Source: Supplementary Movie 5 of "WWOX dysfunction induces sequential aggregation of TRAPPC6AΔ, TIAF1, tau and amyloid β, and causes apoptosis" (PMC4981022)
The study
The authors express fluorescently tagged TPC6AΔ, an isoform of the vesicle-trafficking protein TRAPPC6A with a 14-amino-acid internal deletion near its N terminus, in cultured cells. They use time-lapse fluorescence microscopy to study where it is in the cell, how it behaves with the growth factor TGF-β1, and how it relates to the protein WWOX.

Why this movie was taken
It appears to be the unstimulated control for movies of cells given TGF-β1 (5 ng/ml). COS7 monkey kidney fibroblasts transiently express EYFP-TPC6AΔ (shown in green; brightness reports where the tagged protein is and how much). No TGF-β1 is added. ECFP-tagged WWOX may also be expressed, as in the companion experiment, but this is not certain and no separate channel is seen. Single panel, 25 frames; no clock or scale bar is seen in the frames supplied, and the frame interval is not stated. The identification rests on the movie number in the text; numbering of some later movies is inconsistent in the paper.

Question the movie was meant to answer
Without added TGF-β1, where in the cell is EYFP-TPC6AΔ, and does its distribution change over time?

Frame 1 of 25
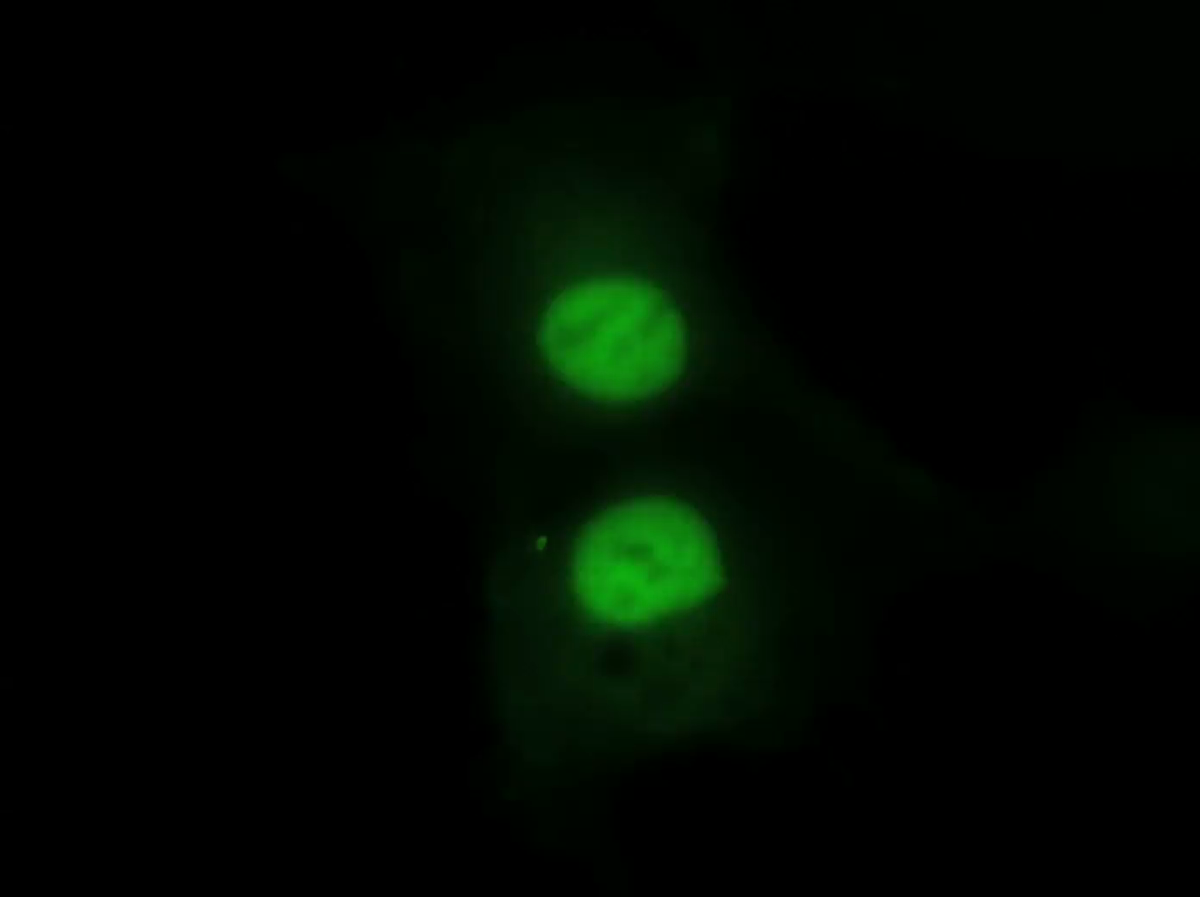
In these COS7 fibroblasts, EYFP-TPC6AΔ is far more concentrated in the nucleus than around it: two nuclei shine strongly, roughly six times brighter than the nearby cytoplasm, although the broad faint cytoplasm still holds a sizeable part of the total. TRAPPC6A is a subunit of TRAPP, a complex that tethers vesicles in ER-Golgi traffic, yet in mammalian cells it is reported mainly in nuclei and perinuclear regions, with unknown nuclear function [PMC4414138]. The fusion, roughly 45 kDa, is probably small enough to leak through nuclear pores, but diffusion alone would tend to even out its concentration. Such enrichment suggests active import, nuclear binding or slow export, perhaps helped by overexpression or by WWOX if it is co-expressed.

Within the lower nucleus the dark patches are probably nucleoli. They matter here, because TGF-β1 is reported to send TPC6A and TPC6AΔ shuttling between nucleoli and mitochondria [PMC4650446]; at this baseline the nucleoli look poor in the protein. The oblique streaks in the upper nucleus may be envelope folds or excluded chromatin. One small punctum beside the lower nucleus could be a vesicle-associated cluster, an aggregate or debris, and the dark hole below that nucleus is probably a vacuole. The two nuclei could belong to neighbouring cells or to one binucleate cell.

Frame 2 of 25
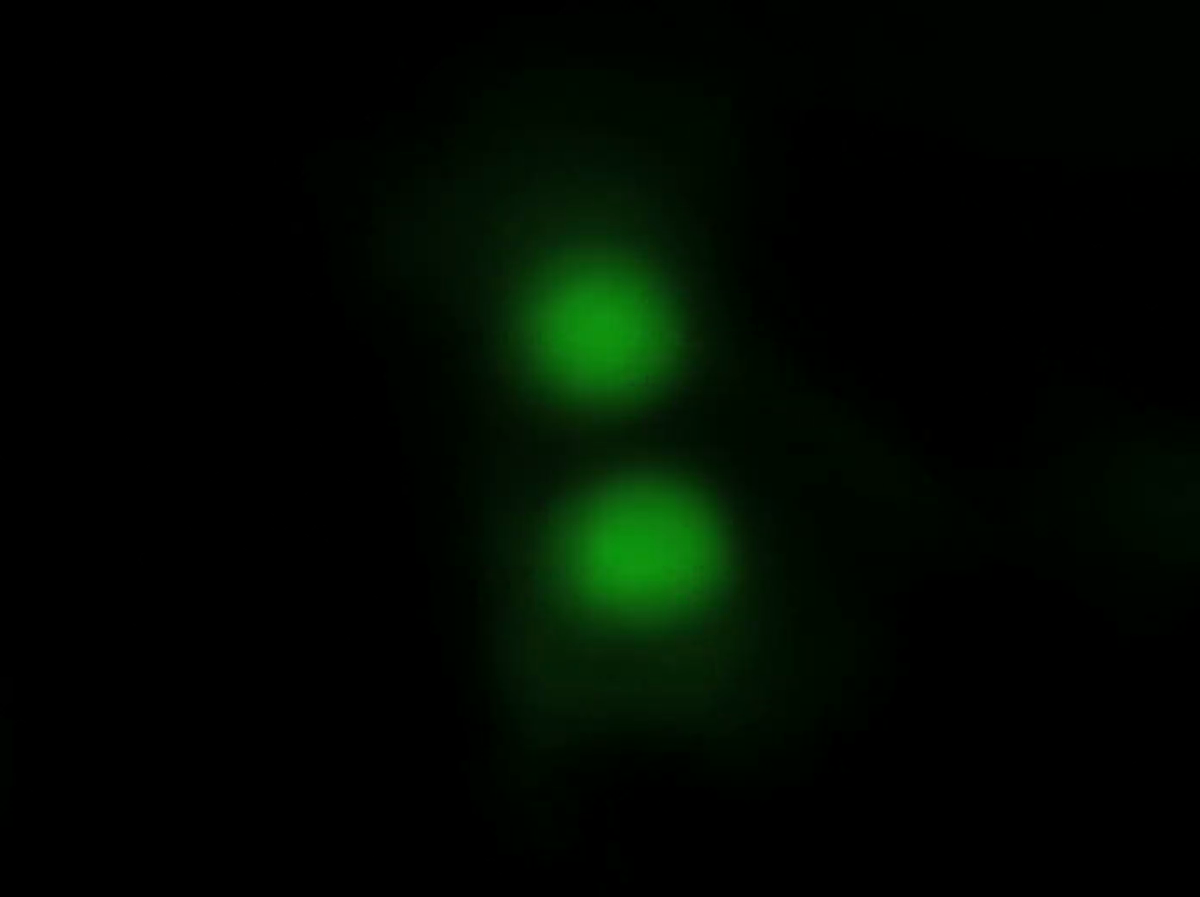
EYFP-TPC6AΔ remains concentrated in both nuclei, with no sign that a substantial share has moved into the cytoplasm. The soft halo around each nucleus should not be read as export, because the whole field has gone out of focus. Export would raise the signal through the cytoplasm while leaving the nuclear edge and nucleoli sharp, whereas here both nuclei and the cell margins blur together and the cytoplasm stays faint.

For the same reason, the rounder nuclei, the lost nucleolar gaps and streaks, and the missing cytoplasmic punctum and vacuole cannot be taken as chromatin reorganisation, cell rounding or vesicle movement. The slightly lower nuclear brightness is also expected when light spreads out of focus, so it does not show protein loss or breakdown. The nuclei keep their spacing, and their small shared displacement probably reflects stage or focus drift rather than migration. So far, the unstimulated cells keep their nuclear pool, but finer redistribution cannot be judged.

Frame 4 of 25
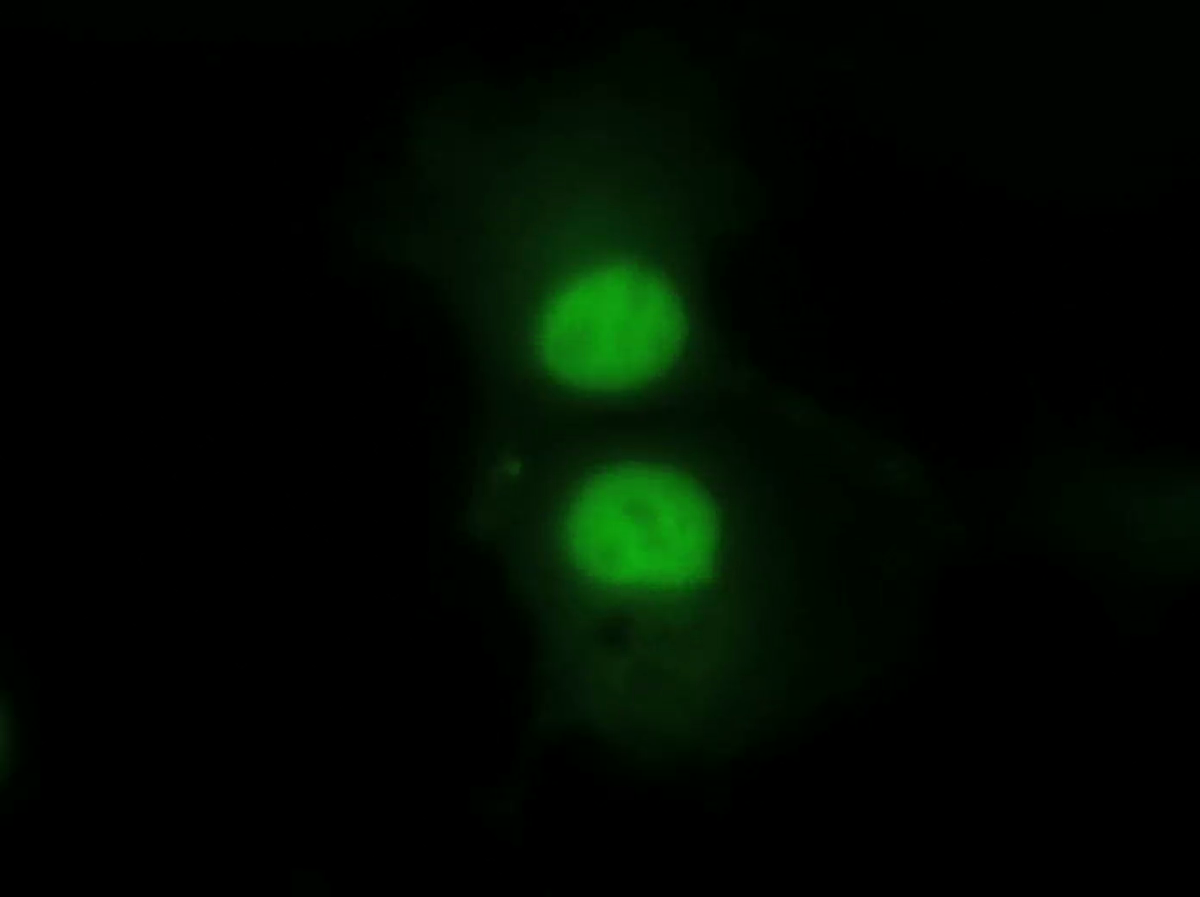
Without added TGF-β1, the cells still concentrate EYFP-TPC6AΔ in their nuclei while they begin to rearrange. Focus returns sharply in frame 3 and softens again in frame 4. The lower nucleus again excludes the protein from probable nucleoli, the upper one shows streaks and the cytoplasmic hole reappears, so blur had hidden these structures. The upper cell has replaced its pointed extension with a ragged, beaded lobe, clearest in frame 3, which is probably a ruffling actin-driven edge.

Since the start, the lower nucleus and its hole have moved together toward the upper nucleus, narrowing the gap between nuclear centres by almost a tenth. The punctum moves the same way but further, about half a nuclear width against a fifth for that nucleus, so it is not simply fixed beside it. By frame 4 it sits in a small bulge of the cell edge, which may be carrying it; it could be a vesicle-associated cluster, an aggregate or adherent debris. Its dimmer look in frame 4 may be defocus.

The faint cytoplasm spreads from each nucleus in opposite directions with a dark band between, which favours two neighbouring cells over one binucleate cell. The cytoplasm looks brighter than in frame 1, but changing focus makes a real gain uncertain.

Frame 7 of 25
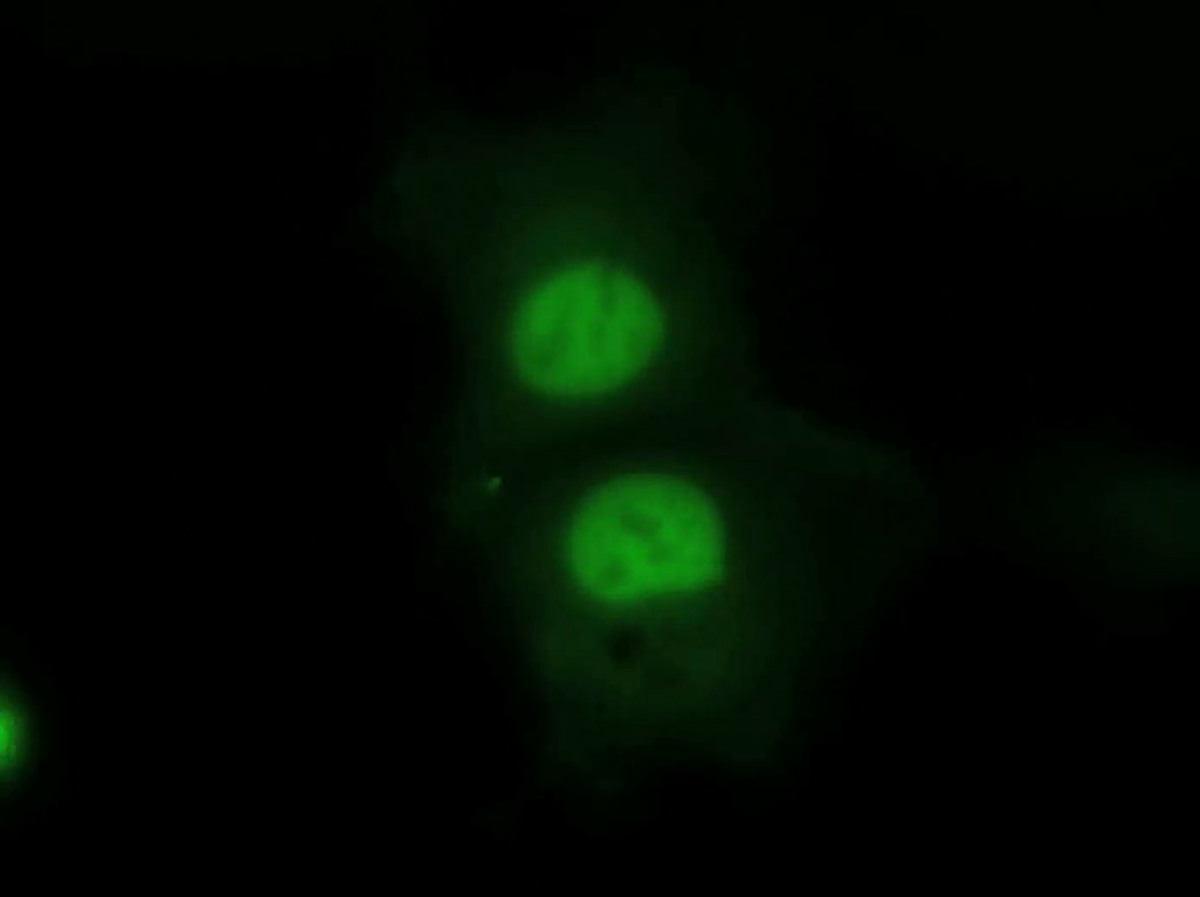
The cells shift their nuclei while EYFP-TPC6AΔ stays concentrated inside them. The upper nucleus glides sideways by nearly a fifth of its width, mostly in one step, while the lower nucleus and its vacuole-like hole edge away from it and a bright neighbour at the field's edge comes into view. These different directions rule out simple stage drift and suggest that each cell is repositioning its nucleus or crawling independently, probably through actomyosin and microtubule forces.

Sharper focus again reveals the lower nucleus's nucleolus-like gaps and the upper nucleus's streaks, in much the same arrangement as before, so neither set is newly formed.

The punctum is compact again, so its dimming was defocus. It moves outward by about the same distance as the cell edge beside it, which fits a particle carried with the margin better than directed transport.

Both nuclei dim by about a tenth and broaden slightly, while the cytoplasm keeps its brightness and spreads, so its share of the total signal rises slightly. Bleaching alone should dim both compartments; nuclear flattening, thicker cytoplasm or a small leak could each contribute, and returning focus adds uncertainty.

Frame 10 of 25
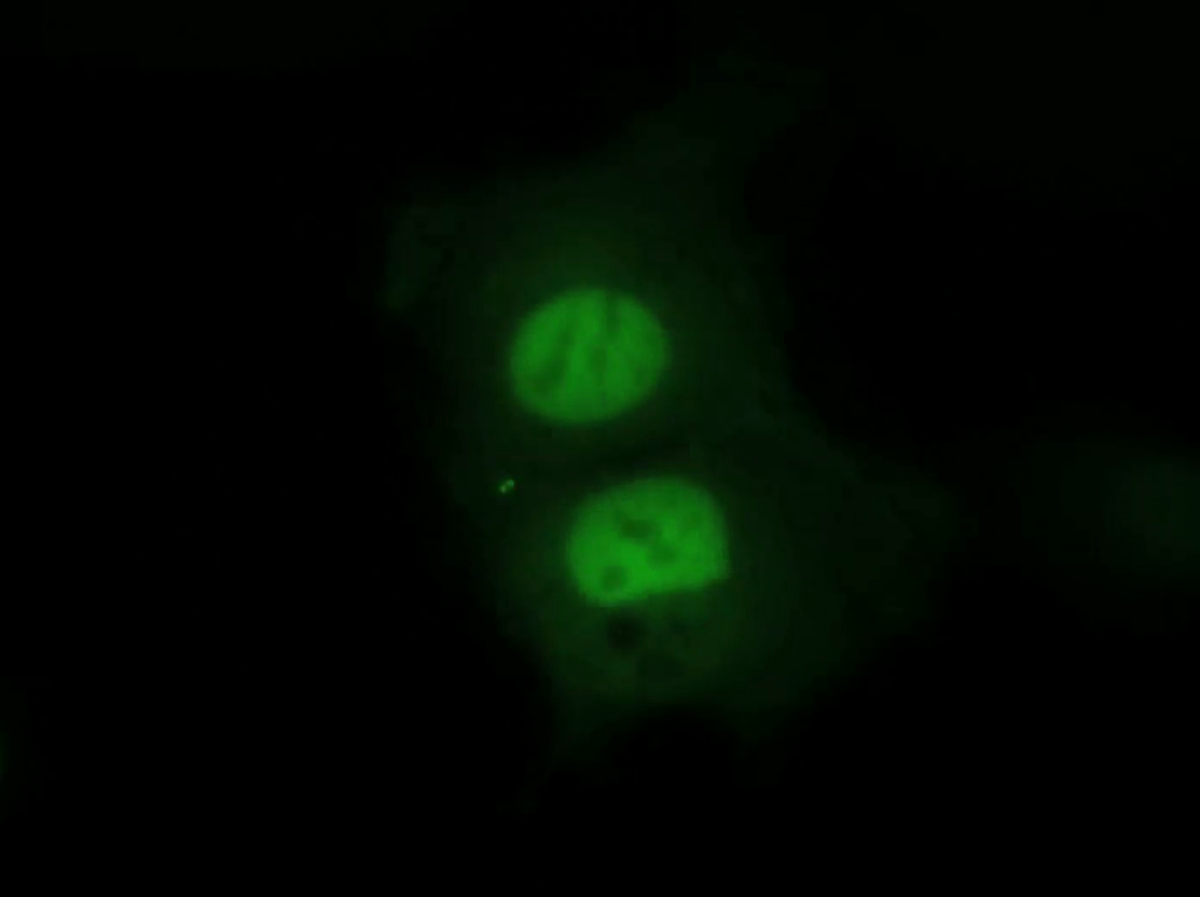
The cells remodel while their nuclei remain the main store of EYFP-TPC6AΔ. The upper nucleus advances toward its neighbour by about a fifth of its height, mostly in the last step, while the lower nucleus barely moves. Its cell also reshapes, drawing in one upper lobe and bulging on the opposite flank, so the nucleus is probably pulled or pushed by actomyosin and microtubules as the cell shifts its margins. The bright cell at the field edge slips out of view, mostly in one step, without a matching shift of the other cells, so it has probably migrated or retracted.

The vacuole-like hole approaches the lower nucleus, whose facing side begins to hollow, and small dark spots show more clearly beside it. Sharper focus may simply reveal these rather than new vacuoles forming. Likewise, the punctum now resolves as two neighbouring particles, which could have been there all along; the pair shifts inward together with the nearby cell edge.

Neither nucleus loses its protein-poor regions. The nuclei dim slightly, yet the cytoplasm near them and on the cells' facing flanks brightens slightly, so the contrast between compartments falls. Their shares of the total signal hardly change, however, so spreading nuclei and shifting cytoplasm explain this at least as well as export.

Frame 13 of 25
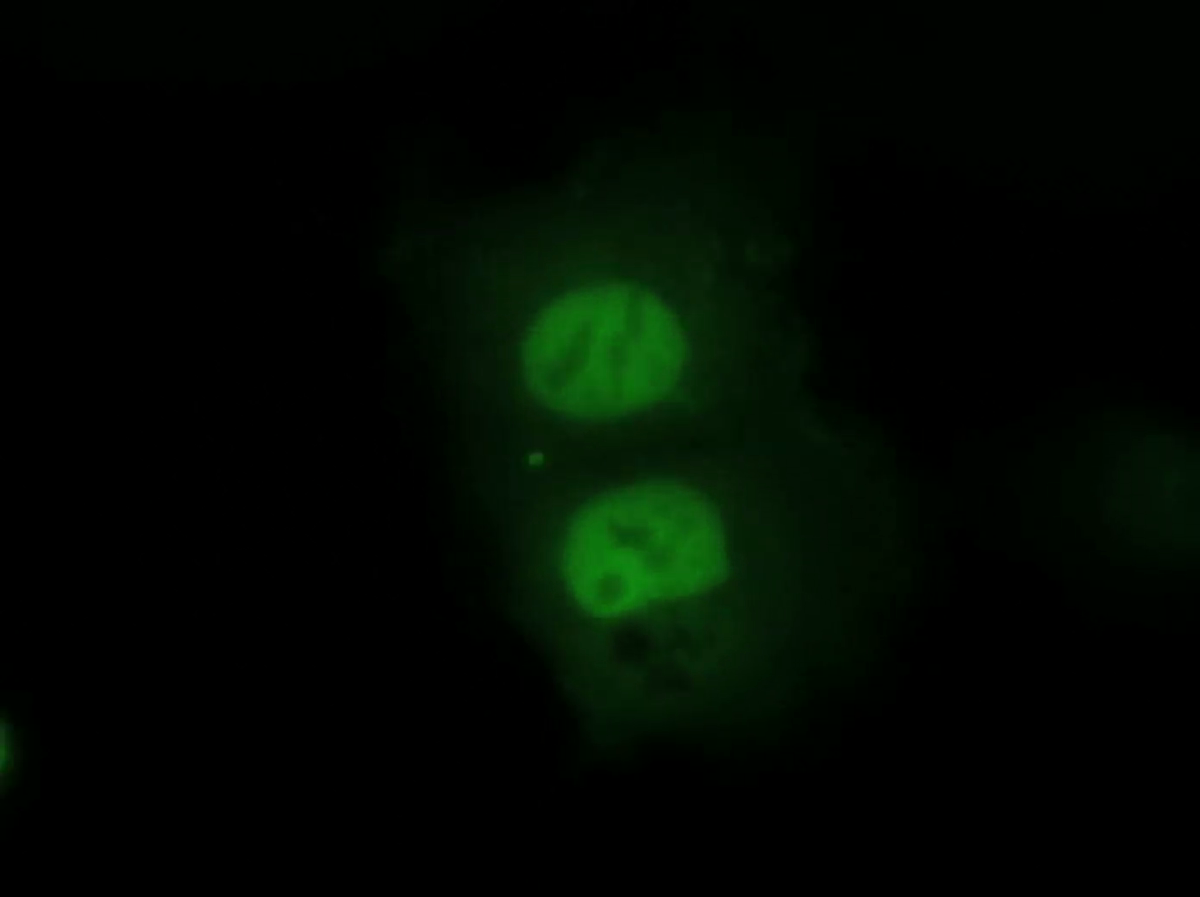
Both cells remodel their edges while EYFP-TPC6AΔ stays mainly nuclear. The lower cell draws in its pointed side extension and fills the concave margin beyond its vacuole-like hole, becoming rounder, while the upper cell spreads on its outer flank and shows faint ruffle-like texture there. This probably reflects actin-driven protrusion balanced by myosin-powered retraction. The upper nucleus slips about a tenth of its width toward that spreading flank, mostly in the last step, and the lower nucleus bulges around its nucleolus-like gap beside a dent that faces the hole, showing how readily its envelope deforms.

The paired particles travel inward by about a seventh of a nuclear width, and the nearby cell edge draws in more than half as far in the same direction. Edge retraction can therefore account for much of this path. Their final turn into the space between the nuclei is less easily explained that way, and motor transport or flowing cytoplasm remains possible. Their blending into one dim spot may be defocus rather than fusion.

Both nuclei dim by about a tenth as they broaden, while the cytoplasm beside them holds its brightness. The totals in the two compartments fall by similar fractions, which fits general bleaching combined with nuclear spreading better than net export.

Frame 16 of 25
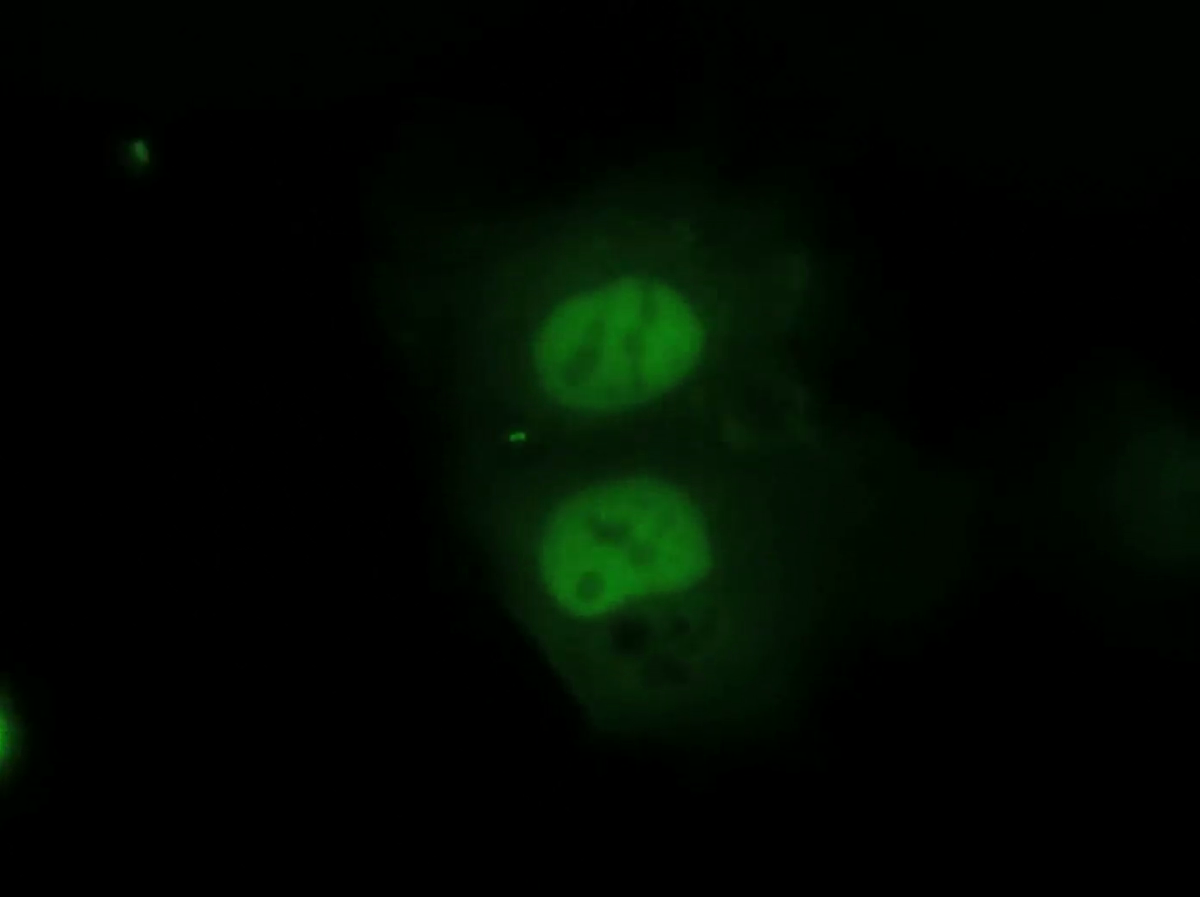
Both cells reposition their nuclei without an obvious release of EYFP-TPC6AΔ. The lower nucleus slides toward its straight-edged flank by about a tenth of its width, slowing as it goes, while the upper one shifts slightly the opposite way and tilts. The vacuole-like hole stays nearly still, so the lower nucleus moves through its own cytoplasm rather than being carried with the whole cell. That cell meanwhile spreads a thin, faint sheet on the opposite flank, toward the dim neighbour on that side. Probably actin-driven spreading and uneven actomyosin or microtubule pulling are coupled here, but the forces are unseen. The faint curved texture near the cell-cell border by the last frame may be ruffling or overlapping membrane.

The paired particles turn back outward and toward the upper nucleus, then stall. The nearby cell edge and the lower nucleus shift outward over the same frames, so the particles may simply ride with the margin; the approach to the upper nucleus could be cytoplasmic flow or motor transport. They are again resolved as two, so their earlier blending was not lasting fusion.

The nucleolus-like gaps and streaks persist. The lower nucleus dims by several per cent more, the upper one by less, and the compartments' shares of the signal stay steady.

